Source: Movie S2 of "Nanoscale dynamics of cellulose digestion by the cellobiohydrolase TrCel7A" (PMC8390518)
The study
The authors track single molecules of Cel7A, a cellulase from the fungus Trichoderma reesei, on bacterial cellulose (Gluconacetobacter hansenii) dried onto glass, to study how it binds and moves. This is purified enzyme; there are no cells.

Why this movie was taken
It illustrates how single molecules are tracked and classed. Left: TIRF fluorescence (greyscale) of biotinylated Cel7A carrying quantum dots (525 nm), with Tetraspeck beads as position markers for drift correction. The beads are generally the brighter objects, but they are not labelled here. Cellulose is not shown. Blue dots are probably fitted positions (not explained). Right: distance (nm) against time (s) for two molecules, labelled "processive" (cyan) and "static" (magenta); curves are drawn in full from the start, and a vertical line appears to mark current time. The paper defines static as under 10 nm of displacement and processive as 10 nm or more over at least 5 s. 1 frame/s, played at 6x; printed frames 1 to 170. Camera pixel 66 nm; no scale bar. The caption gives only the movie number.

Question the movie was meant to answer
When do individual enzymes appear and disappear, and how does each one's position change while bound?

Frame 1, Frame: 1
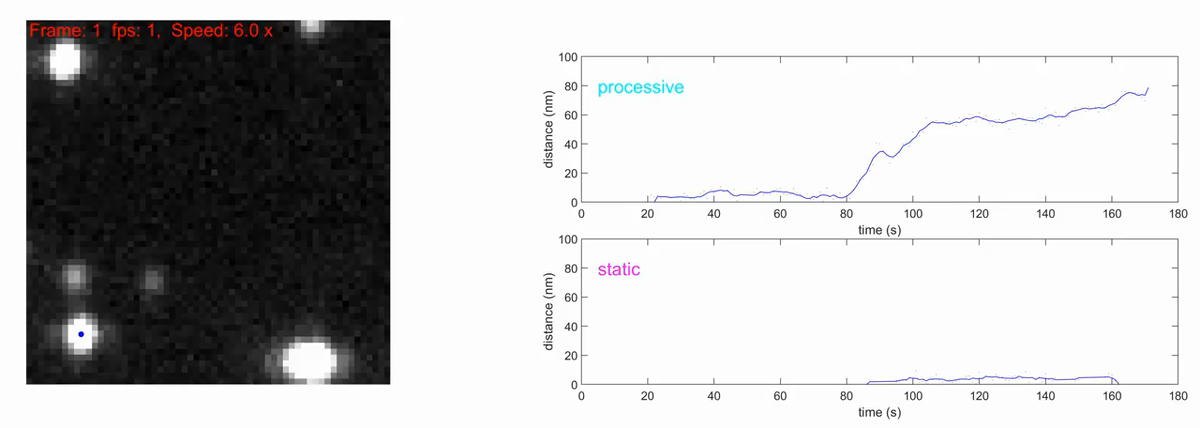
Cel7A is a secreted fungal enzyme that breaks crystalline cellulose down to cellobiose. From other work, a small carbohydrate-binding module holds it to the surface, while its catalytic domain threads a chain, mainly from the reducing end, through a tunnel and cuts off one cellobiose, about 1 nm, per cycle. Because the chain stays in the tunnel between cuts, the enzyme can advance many steps without letting go. Binding without productive threading, or an obstacle ahead, could leave it stationary.

The experiment asks when single enzymes land, move, stall and leave. A quantum dot reports the enzyme's position, not catalysis itself, and the cellulose beneath is unseen. The full-length traces already preview two outcomes: one molecule stays within 10 nm from about 22 to 80 s, then travels to nearly 80 nm; the other is tracked from about 87 to 162 s and hardly moves. A trace's start and end show when the position could be followed, not necessarily when the enzyme bound and left. Even the long run spans only about one camera pixel, so it depends on fitting and drift correction.

Right now neither plotted molecule has begun its trace. The saturated spots, including the one carrying a fitted position, may be beads or very bright dots; brightness alone cannot tell. Two dimmer spots near the marked one are probably quantum-dot-labelled enzymes already bound, though free dots stuck to the surface would look the same. Most of the field is empty, so bound enzyme is sparse enough to resolve singly.

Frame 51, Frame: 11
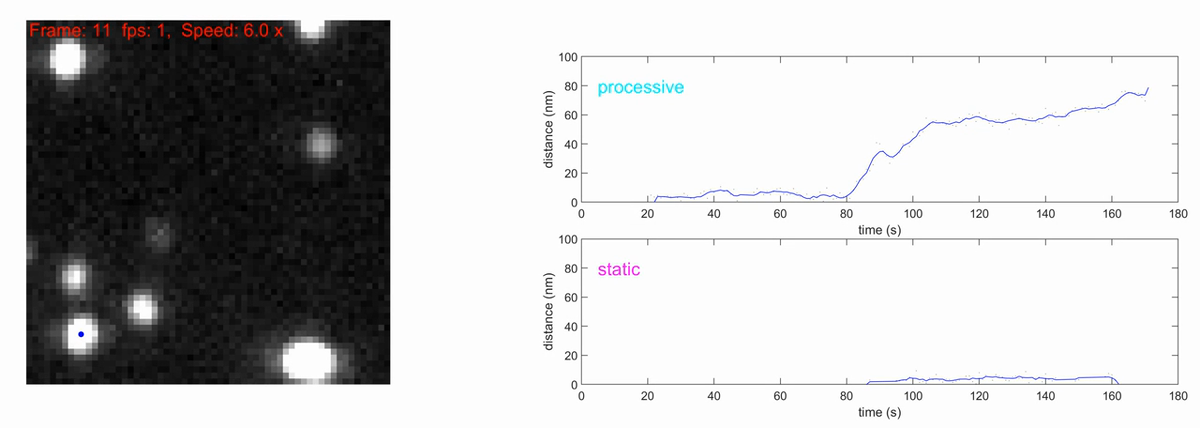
Cel7A molecules are probably landing from solution, the exchange expected when binding is reversible. At 9 s a new spot appears on the far side of the field, on surface that was dark for the first eight seconds. By 11 s two more lie in the group near the marked spot, one of them bright. A dot emerging from a dark blinking state would look the same.

One of the two original molecules faded between 3 and 5 s, flickered at 6 s and is not seen by 8 s, having either detached or had its dot dim. The bright newcomer sits roughly 350 nm away. That is much too far for cutting at a few nanometres per second, and faint signal was briefly present at both places, so this is more likely a separate binding event, or release and rebinding, than a processive run.

The other original molecule stays put beside the marked spot and, after a dip at 6 s, brightens, which reports its dot's emission, not faster catalysis. Neither plotted molecule's trace has started yet.

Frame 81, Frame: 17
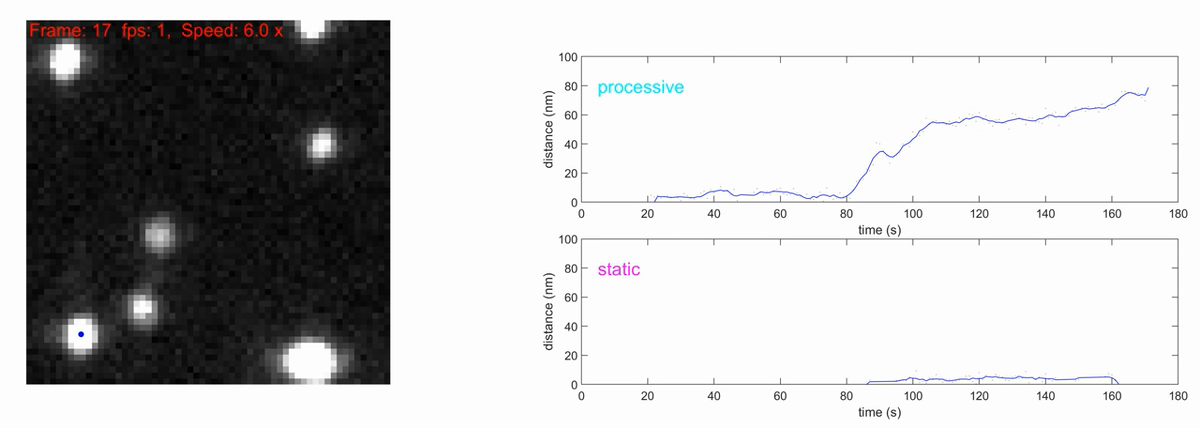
A labelled Cel7A has gone dark, but the movie does not yet show whether the enzyme let go. The molecule beside the marked spot dims after 12 s, is still clear at 16 s, and is essentially gone at 17 s. Loss within about one frame is what a single emitter should show, and it fits release of the enzyme or its dot switching off equally well. A partial spot at the field edge also disappears, by 14 s.

The other spots show why darkness alone is weak evidence for detachment. One almost vanishes at 15 s and recovers at the same place by 16 s, and the far-side newcomer dims from 12 to 15 s before brightening well beyond its first level. These molecules most likely stayed bound while their dots' emission fluctuated, so detachment is also less certain for the fade in the first seconds.

No remaining molecule visibly changes place, although a run of tens of nanometres would stay within one camera pixel. Both plotted traces still lie ahead.

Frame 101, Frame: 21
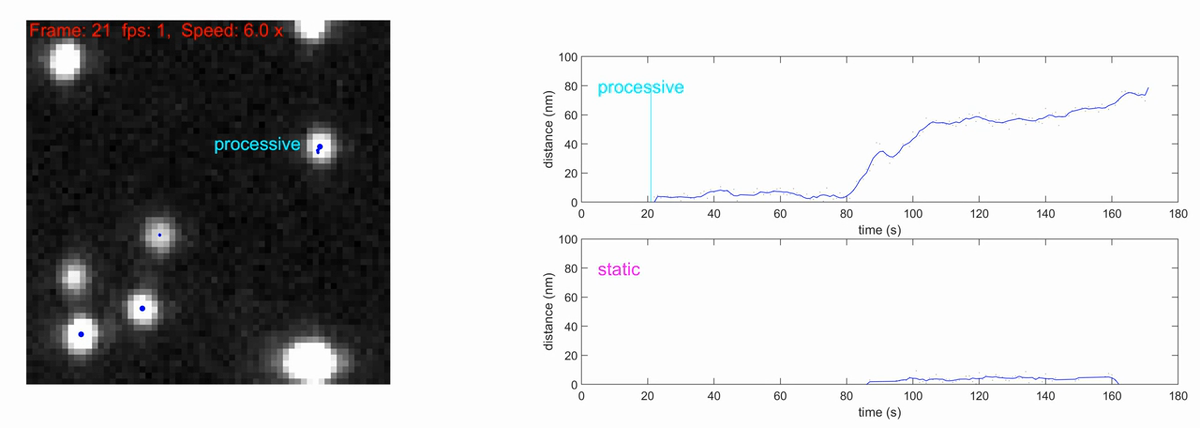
The Cel7A that the authors class as processive is on the surface and, by its trace, about to be followed from a stationary start. The label identifies it as the isolated far-side spot that appeared on dark surface at 9 s. That onset, not the trace's start near 22 s, is the candidate landing; tracking begins once the dot is steadily bright. Its curve stays near 4 nm at first and climbs only after 80 s. Between 18 and 21 s the centre of its spot shifts by roughly 20 nm while its neighbours hold still. This could be a short early advance, or two overlapping dots changing brightness, and it falls before the trace begins.

Two neighbours show dark intervals. The molecule beside the marked spot returns at the same place by 18 s, so it more likely blinked than left. The bright newcomer from 11 s dims at 18 s, vanishes at 19 s and is bright again by 21 s. Rebinding at the same site remains possible, but blinking is simpler.

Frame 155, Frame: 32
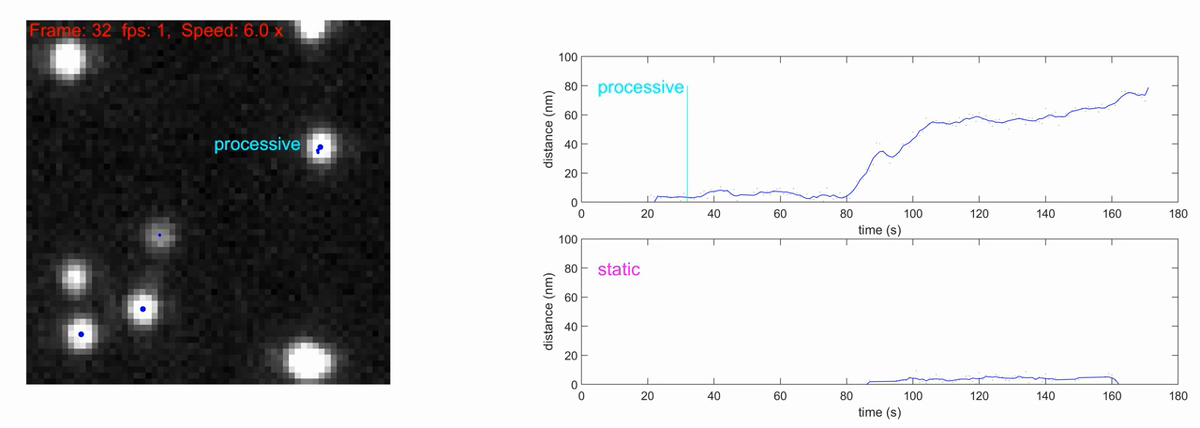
The Cel7A classed as processive stays bound but does not advance. Its trace holds at about 3 to 4 nm for these ten seconds, whereas at the roughly 3 nm per second measured for single Cel7A molecules on bacterial cellulose (PMC10799419) it would have travelled tens of nanometres. The enzyme can therefore remain attached without running; its binding module may anchor it, or a threaded chain may be stalled.

No molecule clearly lands or leaves, so the resolved spots outlast this interval. The molecule lying between the marked group and the processive enzyme dims, partly recovers at 28 s and dims again at the same place, most likely fluctuating dot emission. The large saturated object becomes narrower between 30 and 32 s, possibly because one of several overlapping emitters went dark or left.

The processive molecule's small fitted marks span about 80 nm, the full length of its trace, and do not change, so they show its whole path drawn in advance. A larger mark gives its current position and stays at one end.

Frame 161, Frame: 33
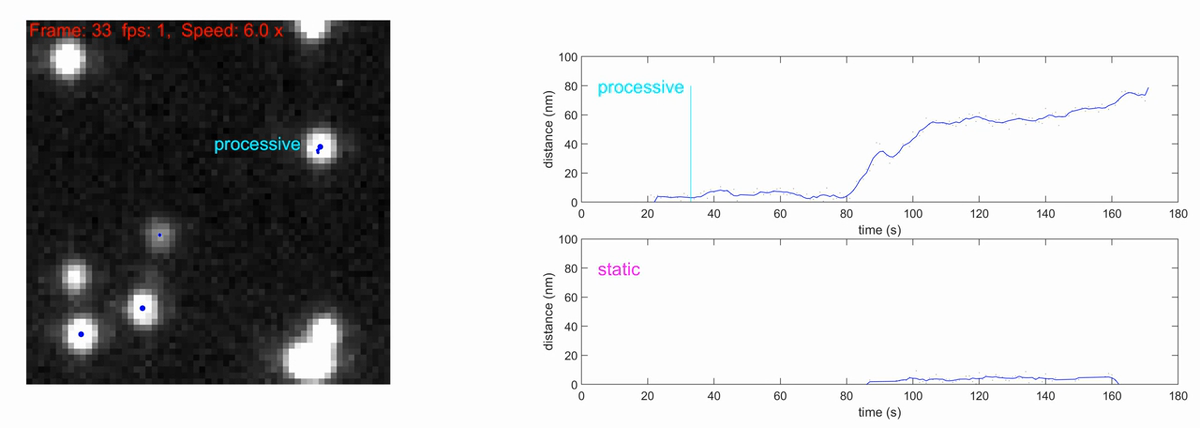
A labelled Cel7A has probably just landed from solution. Between 32 and 33 s, a bright spot appears at full strength beside the large saturated object, where there was only dark surface in all the seconds before. The abrupt onset fits a single dot-carrying enzyme being captured by cellulose, probably through its binding module, its catalytic domain, or both. A dot already bound there and leaving a dark state would look identical, and so would a free dot sticking to the surface, so one frame cannot settle it.

The new spot lies roughly 400 nm from the centre of the saturated object, far beyond what cutting could cover in a second, so it did not get there by a processive run. The saturated object itself regains its width in the same second. Its missing part therefore most likely blinked in place rather than leaving and rebinding as the new spot.

The processive molecule is still bound and stalled near 3 nm, and the other resolved spots hold their places.

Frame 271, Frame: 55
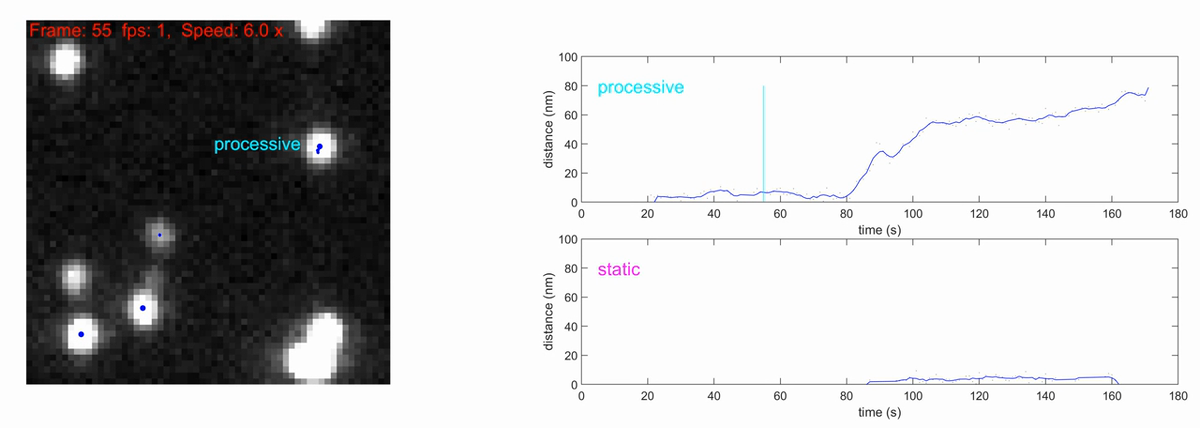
The Cel7A classed as processive stays attached without making net progress. Its trace rises from about 3 to 8 nm by the low 40s, falls to about 5 nm, then sits near 7 nm. Five nanometres would equal about five cellobiose cuts. Optical trapping has recorded some backward steps by Cel7A (PMC4682103), so reversal is possible, but fitting error, residual drift or the dot swinging on its linker is at least as likely, and the excursion stays below the 10 nm threshold.

The molecule between the marked group and the processive enzyme goes dark at 34 s, flickers faintly, and returns at the same site by 44 s. That favours dot blinking over release and exact rebinding. Faint signal also builds up where an original molecule faded in the first seconds, so that molecule may never have left.

The spot that appeared at 33 s goes dark at 43 s and is back at full strength in the same place at 44 s. It was no brief collision, but it clearly blinks, so its appearance could also have been a dot switching on.

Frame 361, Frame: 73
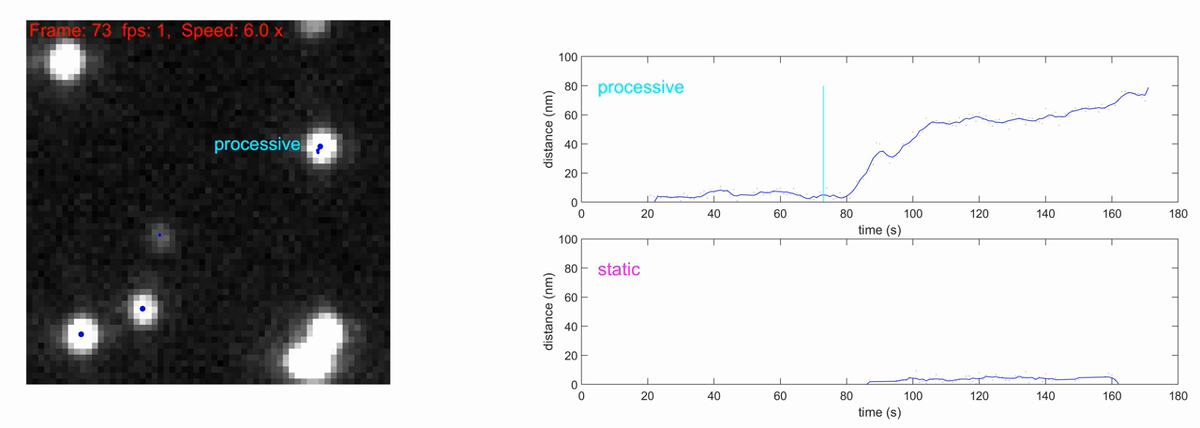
A labelled Cel7A may have left the surface: the molecule beside the first-marked spot is clear at 56 s, almost gone at 57 s, and still missing at 73 s. This absence is much longer than its earlier one of about a second, which makes release more plausible. However, faint signal lingers there at 57 to 59 s and flashes back for two seconds at 65 to 66 s, so a mostly dark dot on a bound enzyme remains possible.

The processive molecule's trace slips back to about 3 nm near 68 s, then stays around 4 to 5 nm. Losing the earlier gain supports measurement error or tethered wobble over a few productive cuts. The enzyme has now been tracked for about 50 s without net travel.

The molecule between the marked group and the processive enzyme stays bright until 65 s, then flickers, dropping at 67, 71 and 73 s and recovering in place between, consistent with fluctuating emission. The object at the far edge dims sharply by 73 s, which suits a quantum dot better than a steady multi-dye bead.

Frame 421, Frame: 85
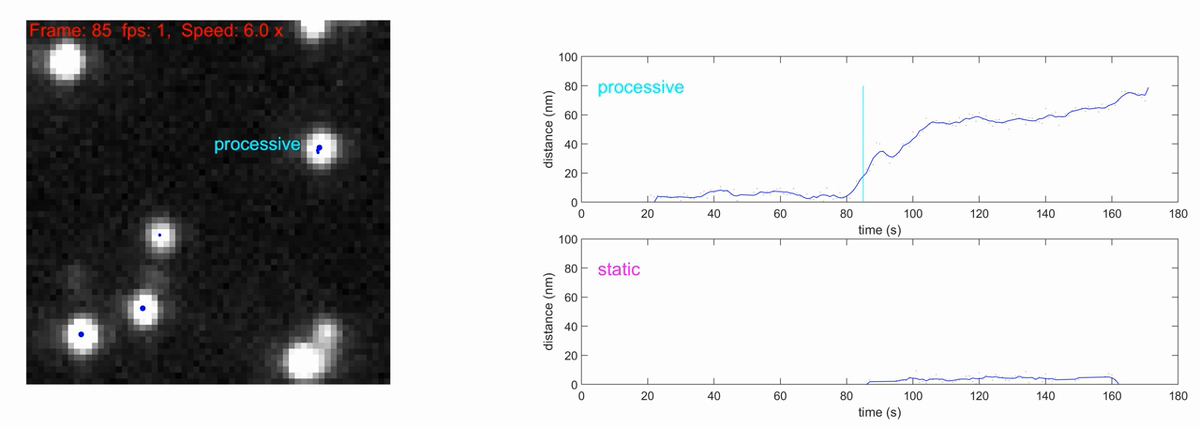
The Cel7A classed as processive has left its long stall and started to run. Its trace holds near 4 nm until about 80 s, then climbs to about 18 nm by 85 s. That is roughly 3 nm per second, or about three cellobiose-sized advances per second if each cut moves the enzyme 1 nm. This sustained rise passes the 10 nm threshold, unlike the earlier reversible wobble. Its spot shifts by a similar amount relative to its neighbours, so stage drift does not explain it. Probably the enzyme either threaded a chain at last or got past a block on one it already held; position alone cannot say which, nor show the cutting. The shift is only about a fifth of a camera pixel, too small to notice by eye.

Elsewhere, the probable 33 s arrival beside the large saturated object is at full brightness at 84 s and dims sharply at 85 s but leaves residual signal, so release is not established. Faint signal flickers back beside the first-marked spot at 81 and 85 s, weakening the case that this enzyme left.

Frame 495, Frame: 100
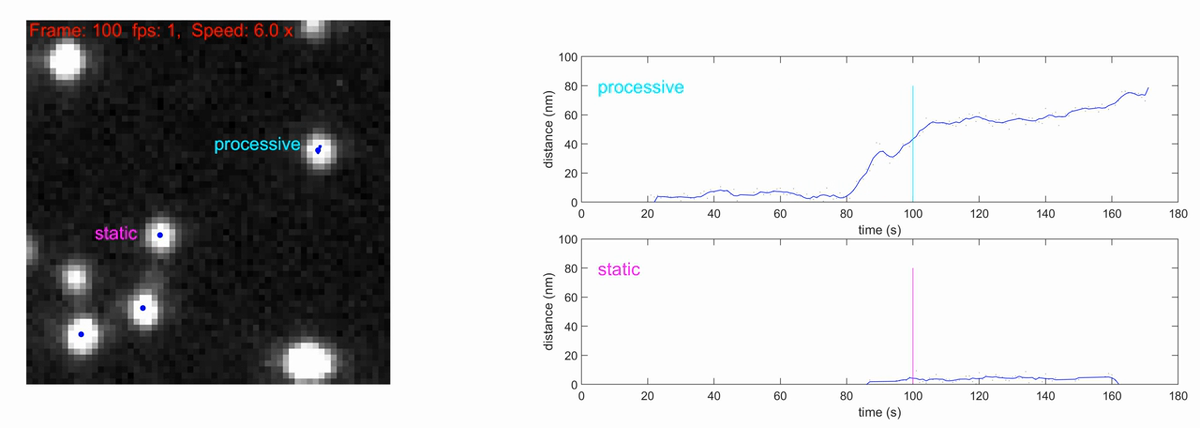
The processive Cel7A keeps advancing, but in bursts. Its trace climbs from about 18 to 35 nm by 90 s, slips to about 32 nm near 94 s, then rises to about 44 nm by 100 s, the second climb slower at roughly 2 nm per second. Its spot moves in step relative to neighbours that hold still, so this is travel, not drift. The enzyme probably met a brief obstacle and resumed on the same chain; the small backward dip is within the earlier wobble, so it need not mean reversal.

The static molecule is the blinking one between the marked group and the processive enzyme, on the surface since about 11 s. Its trace begins near 87 s because its dot becomes bright enough to fit then, not because it binds. It stays below 5 nm while its brightness varies.

The probable 33 s arrival is gone at 86 s and stays absent, consistent with release after about 53 s, or a long dark state. The molecule beside the first-marked spot returns in place by 100 s, favouring blinking over release, though rebinding remains possible. Faint signal also appears at the field edge from 94 s.

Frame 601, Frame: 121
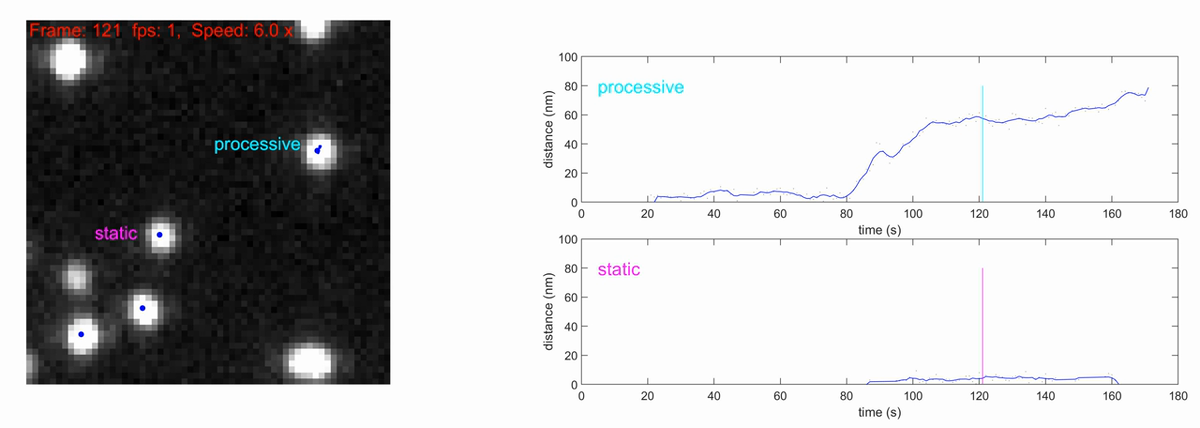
The processive Cel7A has stalled again without letting go. Its trace climbs from about 44 to 55 nm by roughly 106 s, near 2 nm per second, then stays between about 54 and 59 nm through 121 s. This plateau fluctuates about as much as the stall before 80 s, so its small rises need not mean cuts. The run therefore covered about 50 nm in 25 s before halting. Probably the enzyme met an obstacle, such as a chain still packed into the crystal, and stayed held by its threaded chain, its binding module or both. If it had simply come off the cellulose, its spot should have vanished, but it stays bright.

A labelled Cel7A has probably landed at the field edge beyond the first-marked spot. That surface is dark until 102 s, a spot rises there over 103 to 104 s, and it is still present at 121 s.

The static molecule is also still bound, emitting steadily with its trace between about 3 and 5 nm, so immobility alone does not trigger release. The faint emitter between it and its nearest marked neighbour goes dark at 120 s. It lies where an original molecule faded in the first seconds, so this may be another dark period.

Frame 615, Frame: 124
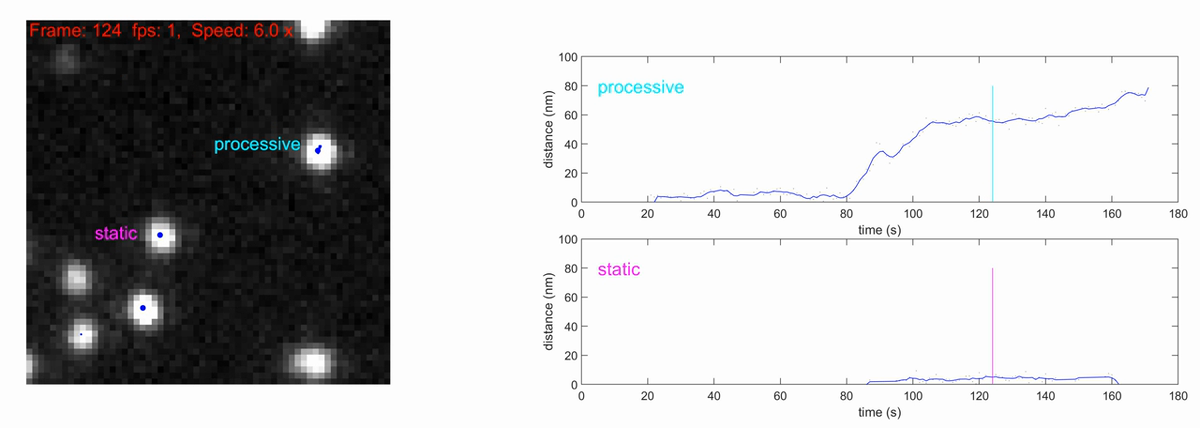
A bright emitter, isolated on the far side of the static molecule from the marked group, is being lost from view. It is saturated through 122 s, dims clearly at 123 s and leaves only a faint trace in place at 124 s. Fading over about two seconds fits one dot spending growing parts of each exposure dark, or several dots switching off in turn. Residual signal means release of the enzyme is not established.

The first-marked spot, steady until now, also dims between 123 and 124 s. Multi-dye beads should not switch like this, so neither saturation nor a fitted mark shows that a spot is a bead; this one may be a dot-carrying enzyme.

The static Cel7A dims at 123 s and recovers one second later, with its trace still near 5 nm, so it most likely stayed bound through a blink. The processive Cel7A remains stalled; its slip from about 58 to 56 nm is no larger than earlier wobble.

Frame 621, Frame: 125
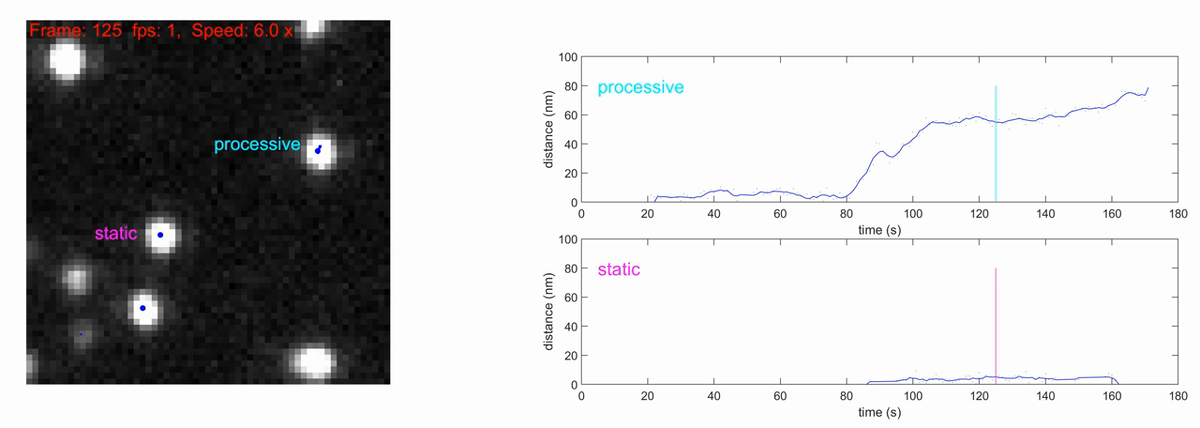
The bright emitter that faded from 123 to 124 s most likely never left the surface. It returns to saturation at the same site within one second, having kept faint signal there throughout, so a dot that blinked on a still-bound enzyme, or stuck to the surface alone, is far likelier than release followed by exact rebinding. The abrupt recovery also argues against several dots switching off in turn, since they would have to come back together. Such gaps would make bound times look too short if each were counted as a departure.

The first-marked spot dims further to a faint residue, strengthening the case that it is a dot rather than a steady bead; whether it is detaching is unresolved. The marked emitter nearest the static molecule stays bright, but it appeared on dark surface by 11 s and went dark at 19 s, so it too behaves like a dot-carrying enzyme rather than a bead.

The processive Cel7A remains stalled near 55 nm and the static one near 5 nm, both still bound.

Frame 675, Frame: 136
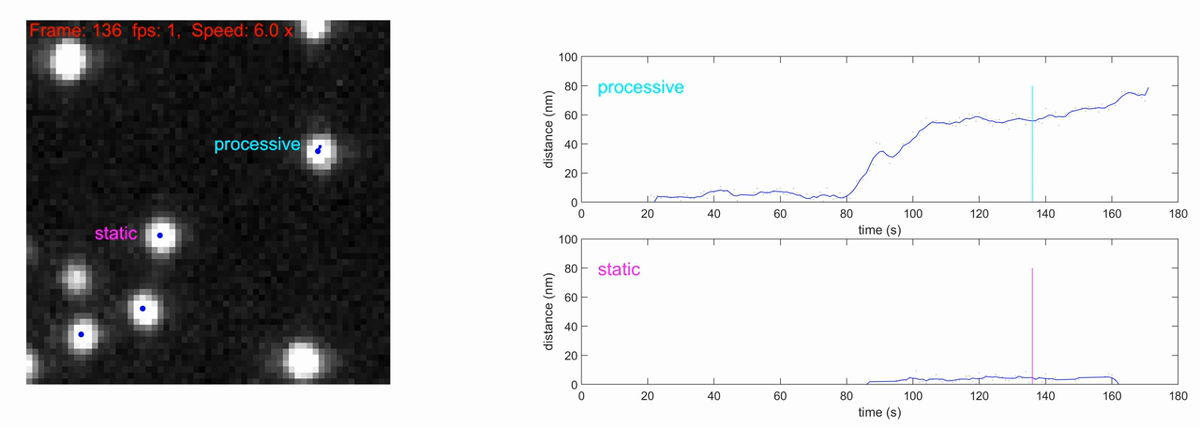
The processive Cel7A is still stalled but bound. Its trace stays between about 55 and 58 nm, so the pause has now lasted roughly 30 s, longer than the 25 s run before it. A blocked chain held in the tunnel probably explains such a wait better than slow cutting, because even one cut per second would have added about 10 nm here. The static Cel7A also stays put near 5 nm.

The first-marked emitter did not leave. It flickers in place, faint at 127 and 128 s, fully bright at 129 s, faint again at 130 s and mostly bright from 132 s. Repeated switching at one site supports blinking of a dot rather than release or a steady bead.

The large saturated object spreads toward the marked group around 129 s, then is narrower by 136 s with its centre displaced about 100 nm. Two or more overlapping emitters changing brightness would explain this without any enzyme travelling, although one landing and another detaching remains possible.

